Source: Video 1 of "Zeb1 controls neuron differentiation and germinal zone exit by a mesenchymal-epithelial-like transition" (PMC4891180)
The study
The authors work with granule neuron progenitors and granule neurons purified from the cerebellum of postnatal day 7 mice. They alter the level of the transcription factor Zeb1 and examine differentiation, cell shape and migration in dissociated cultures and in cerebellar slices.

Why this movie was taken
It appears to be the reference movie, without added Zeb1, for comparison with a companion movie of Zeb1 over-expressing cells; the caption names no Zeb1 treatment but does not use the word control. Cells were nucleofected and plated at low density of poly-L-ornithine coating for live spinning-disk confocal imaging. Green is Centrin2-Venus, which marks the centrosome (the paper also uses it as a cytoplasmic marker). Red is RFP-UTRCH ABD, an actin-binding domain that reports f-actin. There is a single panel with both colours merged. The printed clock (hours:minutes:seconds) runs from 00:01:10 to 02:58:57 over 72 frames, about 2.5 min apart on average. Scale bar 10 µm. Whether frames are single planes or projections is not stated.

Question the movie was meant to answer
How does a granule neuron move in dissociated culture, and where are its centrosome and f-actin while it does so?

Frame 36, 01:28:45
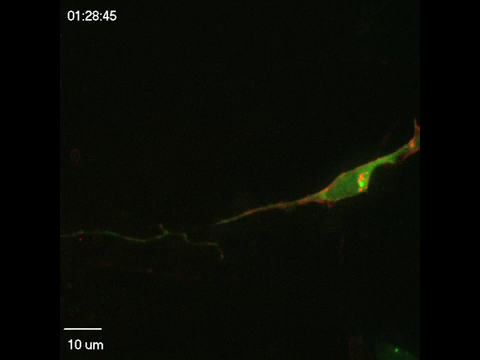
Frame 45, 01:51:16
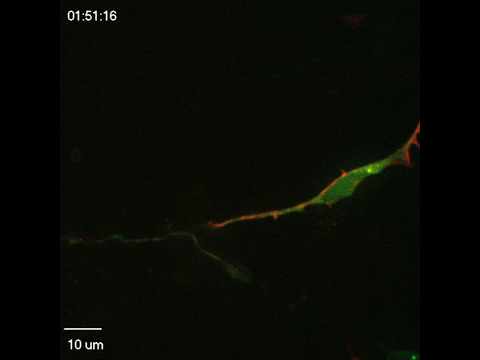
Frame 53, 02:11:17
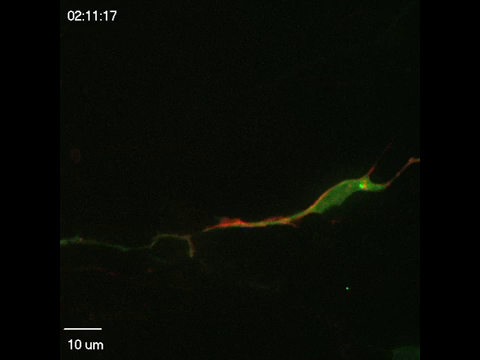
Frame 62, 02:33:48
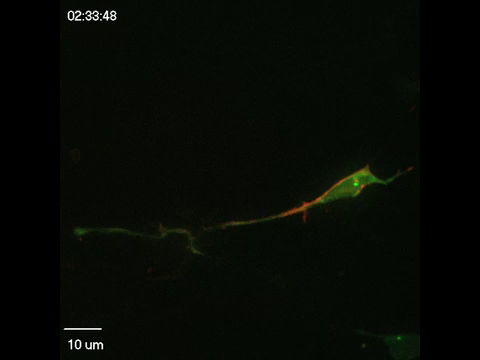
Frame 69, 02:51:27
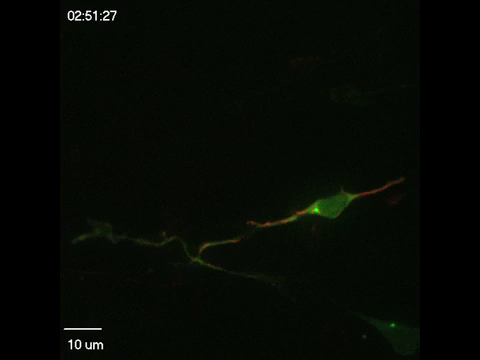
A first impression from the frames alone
F-actin enrichment shifts to the trailing process about an hour before the centrosome crosses to that side. From about 01:31-01:36, and strongly at 01:56-02:11, the trailing process is among the most f-actin-rich parts of the cell. The leading process meanwhile narrows, with transient f-actin returning near the field edge. The Centrin2-Venus centrosome stays on the old front side through this period and is first seen at the opposite pole at 02:51. In this cell, actin polarity therefore appears to flip first and the centrosome follows, the reverse of the idea that centrosome position chooses the front. Comparing places within a frame avoids most of the bleaching problem. Causality is inferred from order in one cell.

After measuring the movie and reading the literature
Rear process thickens during stall; no actin-specific flip
In the one neuron that stalled, the rear process gained actin signal because it thickened, not because it became richer in actin relative to the cytoplasmic signal, and its centrosome had already sat on the rear side twice while the cell moved forward, so the movie does not show actin choosing a new front before the centrosome.

Two tests came out against the claim, and two could not be run. The rear process shows no actin-specific enrichment, and the centrosome had been rearward before. No other reversing cell with an actin label exists in the two actin movies, and the leading growth cone is out of the field. Everything below is one cell and one stall.

A granule neuron crawls right for about 80 minutes, stalls near the field edge, and drifts back about 7 um. Behind the soma, red per unit length climbs from 184 (frames 21-29) to 677 (49-53), while the visible leading process falls from 818 to 297. Total red is higher behind in 15 of 17 frames of 43-59. That part of the observation is real: the field is stable to 0.5 px, and bleaching would lower red.

The rise is not specific to actin. Centrin2-Venus, which also fills the cytoplasm, and process width rise together with red over frames 30-53, while the red/green ratio has no trend (rho 0.08, p=0.71). The ratio is higher behind in only 5 of 17 frames of 43-59. Against my reading, it is higher behind in 4 of 6 frames of 37-42 and 5 of 6 of 60-65; the first is a dip ahead with the rear unchanged, the second reflects faint signal ahead. The measure does detect polarity: 2.19 ahead and 1.11 behind in frames 1-10. Local actin cables are visible, so small local enrichment is not excluded.

The centrosome does stay on the old front half in all 21 clear frames of 36-46, 50-55 and 60-65, moving closer to the middle by 65, and is on the far side in the one clear frame afterwards (69). But it was also on the rear half in 9 of 9 clear frames of 5-8 and 25-29, during forward movement. A rearward centrosome in this cell does not mark reversal. The stop at frames 34-36 comes before or with the main rear rise.

In Video 3, one stationary cell moves cytoplasm to one side before its nucleus follows and while its centrosome wanders; this supports process before centrosome, without actin, and two green dots limit it. In Video 2, one faint bipolar cell keeps its centrosome forward, so loose coupling is claimed for this cell only.

The paper describes leading-process actin and plots none of this. Nucleus-centrosome inversion, and centrosomes following active processes, are reviewed; interneuron reversals show the same order. What remains is redistribution of volume in one stalling, possibly stressed cell. Cause is untested.

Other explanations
(1) True actin polarity flip before centrosome crossing: about 10%. For: total red is higher behind in 15 of 17 frames of 43-59, before frame 69; ratio higher behind in 4/6 frames of 37-42. Against: no R/G trend (rho 0.08), ratio higher behind in only 5/17 of 43-59, tip unseen, centrosome rearward twice before.
(2) Failing or photostressed cell retracting and shrinking: about 20%, can overlap with the best reading. For: soma and leading process shrink, total red falls to about 28%. Against: the trailing side still reshapes at the end.
(3) Focus or bleaching alone: under 5% for the rise in red, which bleaching would oppose. Focus does limit centrosome timing: the crossing lies somewhere between frames 65 and 69, and the far-side position rests on one clear frame.

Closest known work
Nearest opened: PMC3728923 (passages), a review: the nucleus transiently overtakes the centrosome in many migrating neurons; cites Umeshima 2007 (granule cells, nuclear movement independent of centrosome position) and Distel 2010; says the centrosome tends to move towards the most actively extending process. Same: rearward centrosome during advance; centrosome following process activity. Differs: no spontaneous granule neuron stall with an actin label in the passages read. Left as new: only the description of one such cell.
PMC10695954 (passages): interneuron reversals by a new soma branch that the centrosome then selects, old leading process retracting. Same order; differs in cell type, no f-actin measure in the passages read.
PMC4289176 (passages): granule neurons, same UTRCH probe, actin in soma and proximal leading process, soma sliding past adhesions into the trailing process; forward migration.
PMC2000450 and PMC2983064: tried, not in the open collection. PMC5331215: abstract opening only.

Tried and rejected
Drift from the left strip gave exact zeros, probably locked to overlay features; replaced by a debris ring. First soma segmentation included proximal process and misplaced the centrosome in frames 1-3; redone with width-based edges and inspected; edges in 32, 34 and 35 still include process. Spots with DoG below 50 were dropped. The mask-based leading measure broke where the process was thin; replaced by a ridge trace. My earlier statement that Video 2 has no bipolar process was wrong. My earlier word 'reversing' for the Video 3 cell is narrowed: it was stationary before it moved; its two green dots may swap in the tracking.

